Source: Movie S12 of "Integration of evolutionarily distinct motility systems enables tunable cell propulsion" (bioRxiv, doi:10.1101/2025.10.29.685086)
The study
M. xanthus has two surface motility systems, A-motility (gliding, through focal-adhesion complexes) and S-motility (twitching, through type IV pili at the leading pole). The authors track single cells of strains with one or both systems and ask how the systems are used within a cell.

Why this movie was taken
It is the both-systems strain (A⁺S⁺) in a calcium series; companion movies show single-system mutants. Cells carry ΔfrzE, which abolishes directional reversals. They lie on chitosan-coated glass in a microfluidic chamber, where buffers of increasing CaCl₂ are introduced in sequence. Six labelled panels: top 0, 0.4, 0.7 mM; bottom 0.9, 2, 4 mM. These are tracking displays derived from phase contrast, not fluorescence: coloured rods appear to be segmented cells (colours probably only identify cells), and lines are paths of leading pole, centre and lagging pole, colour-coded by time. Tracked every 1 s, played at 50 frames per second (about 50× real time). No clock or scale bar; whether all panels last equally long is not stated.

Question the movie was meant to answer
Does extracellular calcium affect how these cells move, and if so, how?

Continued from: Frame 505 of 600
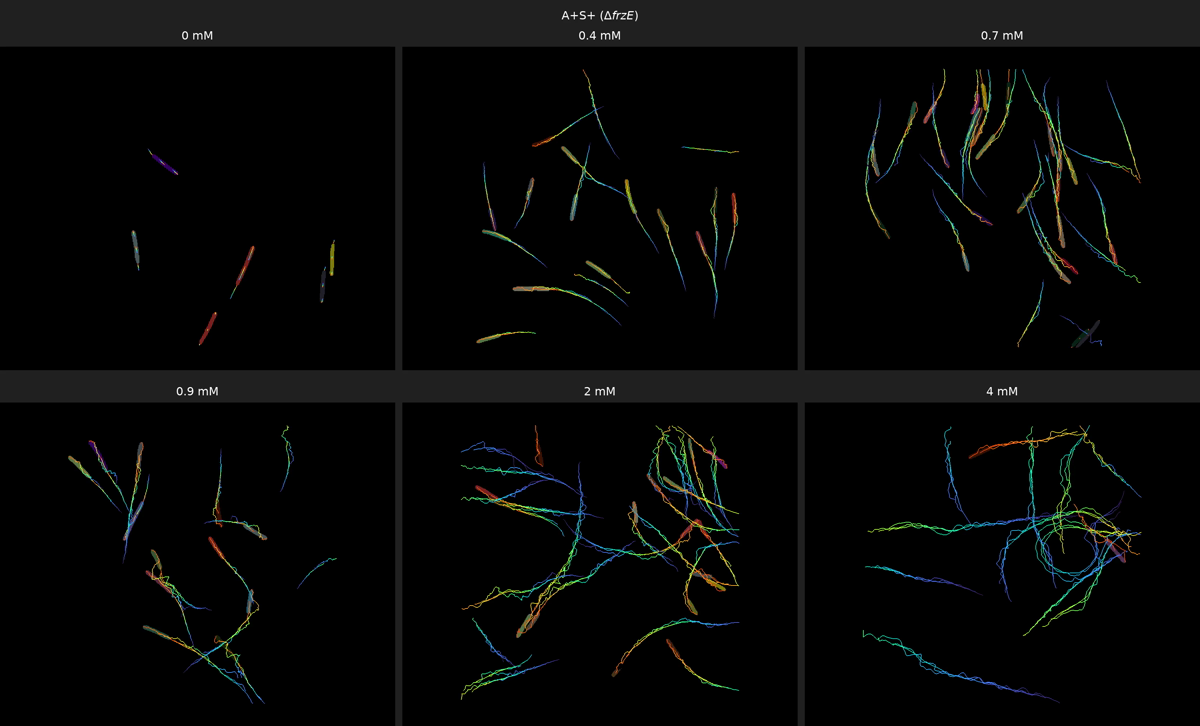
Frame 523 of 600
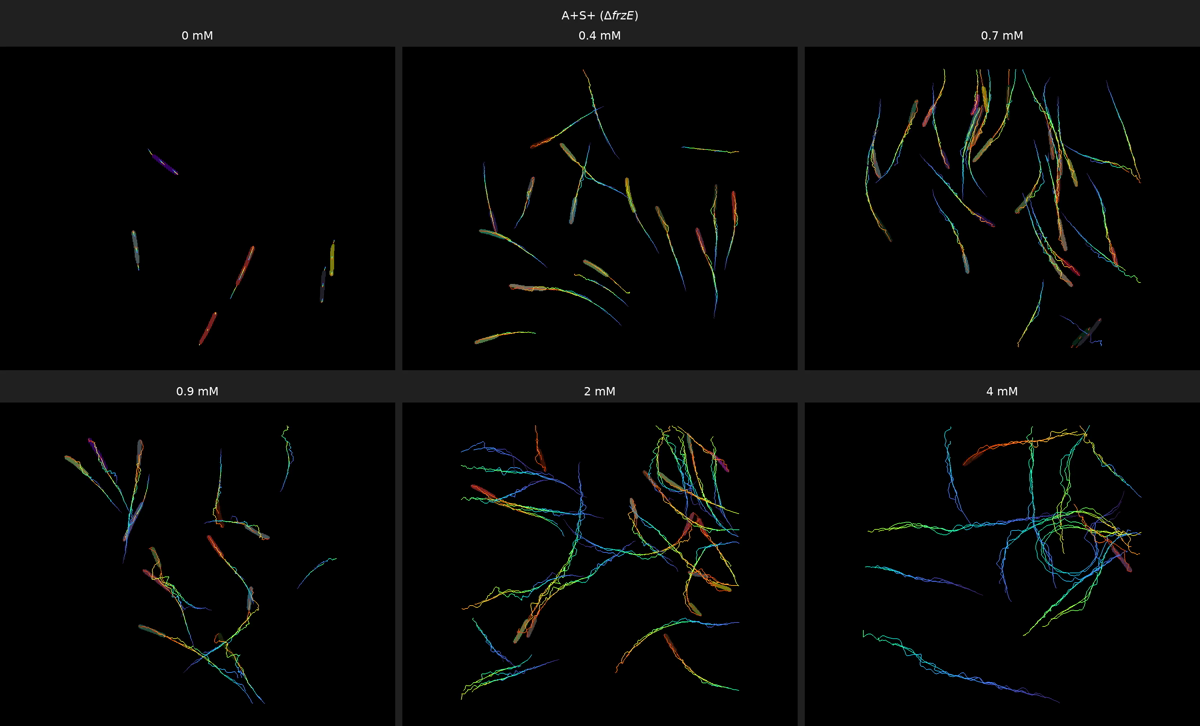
Propulsion continues at 4 mM calcium. The two cells still tracked there each advance roughly 0.35 to 0.4 of a body length in 18 s. They head in clearly different directions, so each is driven by its own leading pole and not swept along by flow.

At 2 mM, two cells lying side by side move the same way at nearly the same pace, by about a fifth of a body length. In *M. xanthus* generally, cells tend to follow slime trails, and pili can grip a neighbour's exopolysaccharide. Either could align this pair, but so could a chance meeting, and contact forces cannot be seen here. Other 2 mM cells gain only about a tenth to an eighth, still overlapping the more active cells at 0.9 mM.

Cells at 0.4 and 0.7 mM creep by about a tenth of a body length or less, and the two parallel rods at the edge of the 0.7 mM field stay put. The 0 mM cells remain attached and stalled. No cell visibly backtracks.

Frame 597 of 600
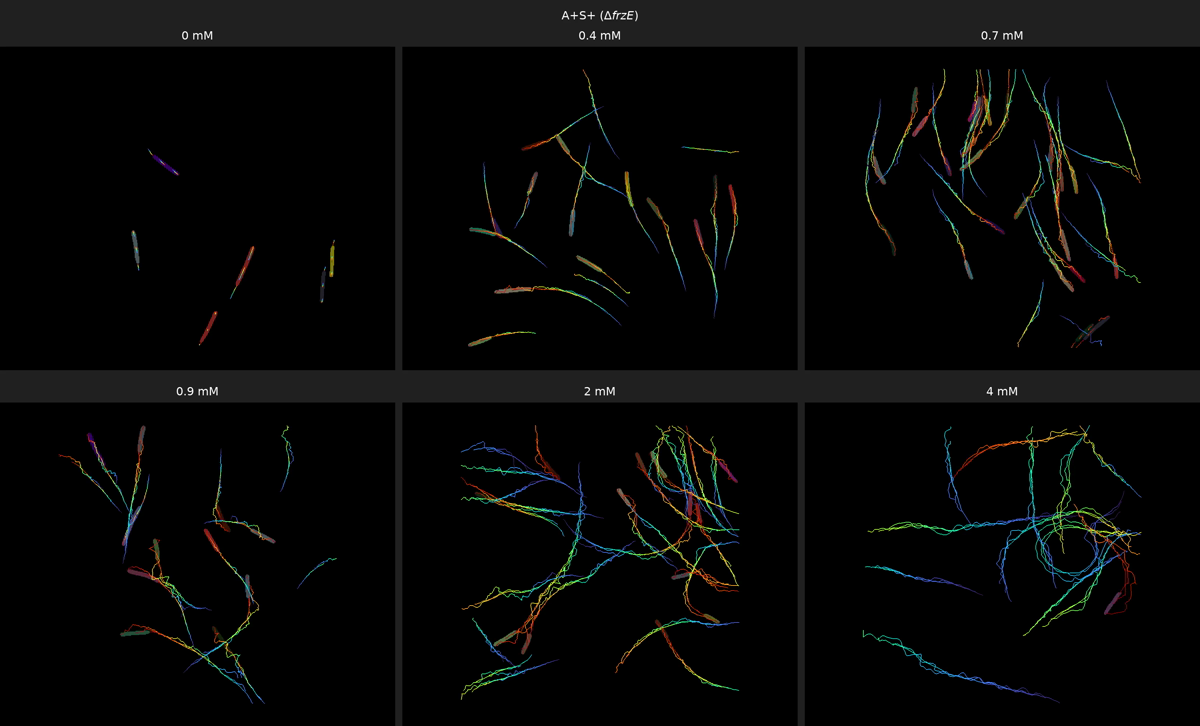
Over these 74 s at 4 mM calcium, the cell toward the edge beside the old loop drives its front forward about two body lengths while turning by roughly a right angle from its old heading. It shows no backtracking, so it again steers rather than swapping poles. The other cell, which had come in from a different edge, goes on for about half a body length before its outline disappears mid-field, which may be detachment or tracking loss.

At 2 mM, the side-by-side pair splays apart after one front swings outward. This weakens the idea that a shared trail or pilus contact was holding them in line. At 0.9 mM, two cells swing their bodies to new orientations with little net advance. That fits pili pulling a loosely held front, though weak adhesion alone could allow it.

At 0.4 mM, cells still follow their long axes, the quicker ones covering roughly a third of a body length, while 0 mM cells remain attached and stalled. Overall, higher calcium goes with faster travel and freer steering in this strain. In the companion movies the same trend appears in cells with pili alone, while cells with gliding alone stay slow and straight, which points to the pili as the main calcium-sensitive engine.

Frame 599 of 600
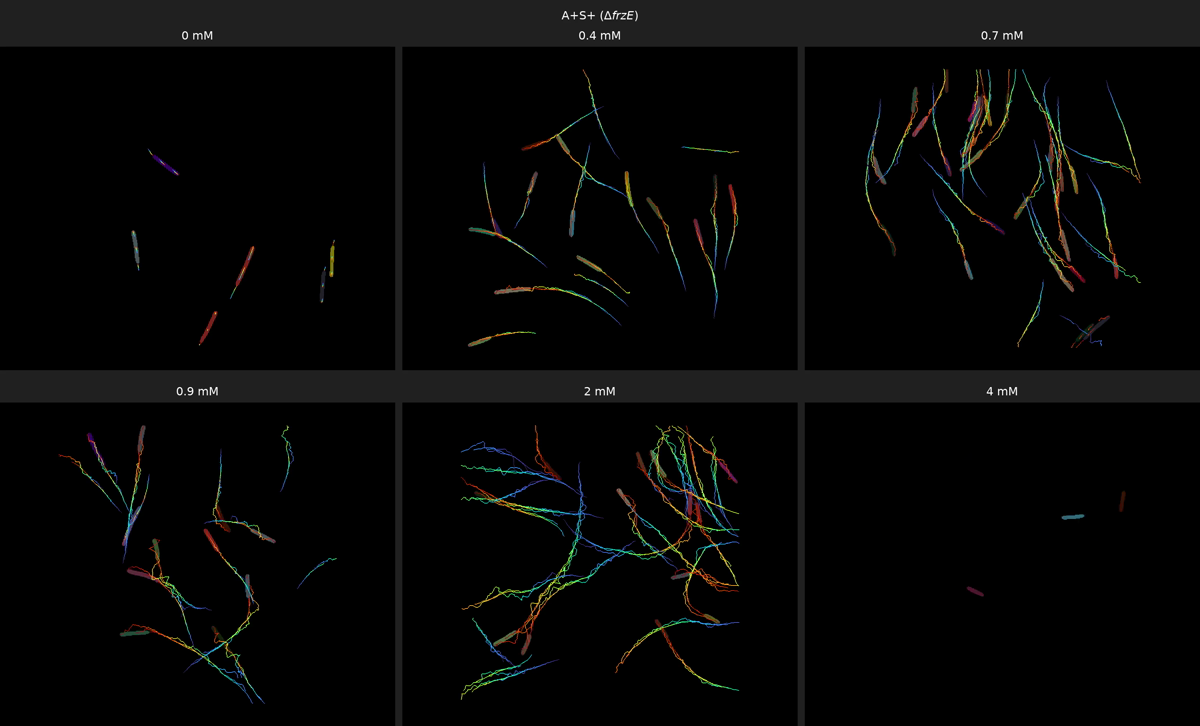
The cells do nothing new in these two seconds. At 4 mM calcium, all the accumulated paths vanish and three rods stand exactly where the first three cells stood when the movie began. The recording in this panel has ended and restarted, so neither motility nor mass detachment explains the switch.

The 4 mM cells were therefore followed for 598 s, slightly less than those in the other panels, so a longer recording does not explain their longer paths.

Elsewhere the cells hold their places: those at 0.4–2 mM do not visibly advance, as expected over so short a time, and those at 0 mM remain attached and stalled. The link between calcium and travel stands. The companion strains make the pili the likelier source of its calcium dependence, though how calcium acts on them is still unresolved.

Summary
These ΔfrzE *M. xanthus* cells carry both engines, gliding through focal adhesions and pili that pull the leading pole. In this strain, output rose with calcium. Median travel was about 0.01 body length per minute at 0 mM, 0.2–0.25 at 0.4–0.9 mM, 0.5 at 2 mM and 1 at 4 mM. At 0 mM, cells stayed attached and almost stationary for about ten minutes. Two crept roughly a third of a body length, so propulsion was very weak but not absent. At 0.4 and 0.7 mM, cells crept mostly along their axes. By 305 s, some poles at 0.9 mM swung sideways with small net advance. At 2 mM, many cells travelled farther while swaying. At 4 mM, the fastest covered about two body lengths within 76 s; one closed a circle a little over two body lengths across by 305 s, and most had left the tracked area or been lost from tracking by 383 s. Cells tracked later kept up a body length or more per minute. None clearly backtracked, consistent with disabled polarity switching. At 599 s, the 4 mM recording restarts from its first frame.

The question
Calcium very probably affects movement: near-stalling without it, axial creep at 0.4–0.9 mM with growing sway, and faster, freely steered travel at 2–4 mM. Frames 229 and 305 show this best; frame 459 shows that output overlaps between 0.9 and 2 mM, favouring a graded rise with its largest step there. The paths here cannot assign the effect to one engine, but the companion movies help. Cells with gliding alone stay slow and straight at every calcium level; cells with pili alone are nearly still at low calcium and travel and sway at 2–4 mM. The rise in speed and sway is therefore probably mainly pilus-driven. Both-system cells move faster than either mutant at matched calcium, so the engines may reinforce each other. The answer is still partial: few gliding-only cells were tracked at 2–4 mM. Concentrations were introduced in sequence, so time in the chamber probably rises with calcium, and loss of fast cells biases later frames. Reversed or randomised calcium order is needed.

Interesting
1. Pole sway grows with calcium together with travel. The cell axis typically shifts by about 1° in 5 s at 0.4 mM, 1.7° at 0.9 mM, 3.5° at 2 mM and 6° at 4 mM. A few 0.9 mM cells swing strongly while still creeping, so pili may engage before they can haul the whole body. The pilus-less strain stays near 1° or below throughout, so loose body adhesion without pili is a weaker explanation. Label pili and AglZ in the same cells at each calcium level, and measure pilus binding lifetime.

2. One 4 mM cell turned persistently the same way (about 80–285 s). A neighbour arced more gently in the same sense, while another late cell curved the other way. A bent body or off-axis adhesion may steer them. With so few cells, confidence is low. Measure curvature bias in many cells alongside body shape and focal-adhesion position.

3. Most 0.4 mM cells head one way and most 0.7 mM cells nearly the opposite way. Flow, inherited alignment or slime trails could orient them, though a fixed flow alone would not explain both. I am fairly sure of the bias, not its cause. Stop or reverse flow while following the same cells, and stain slime.

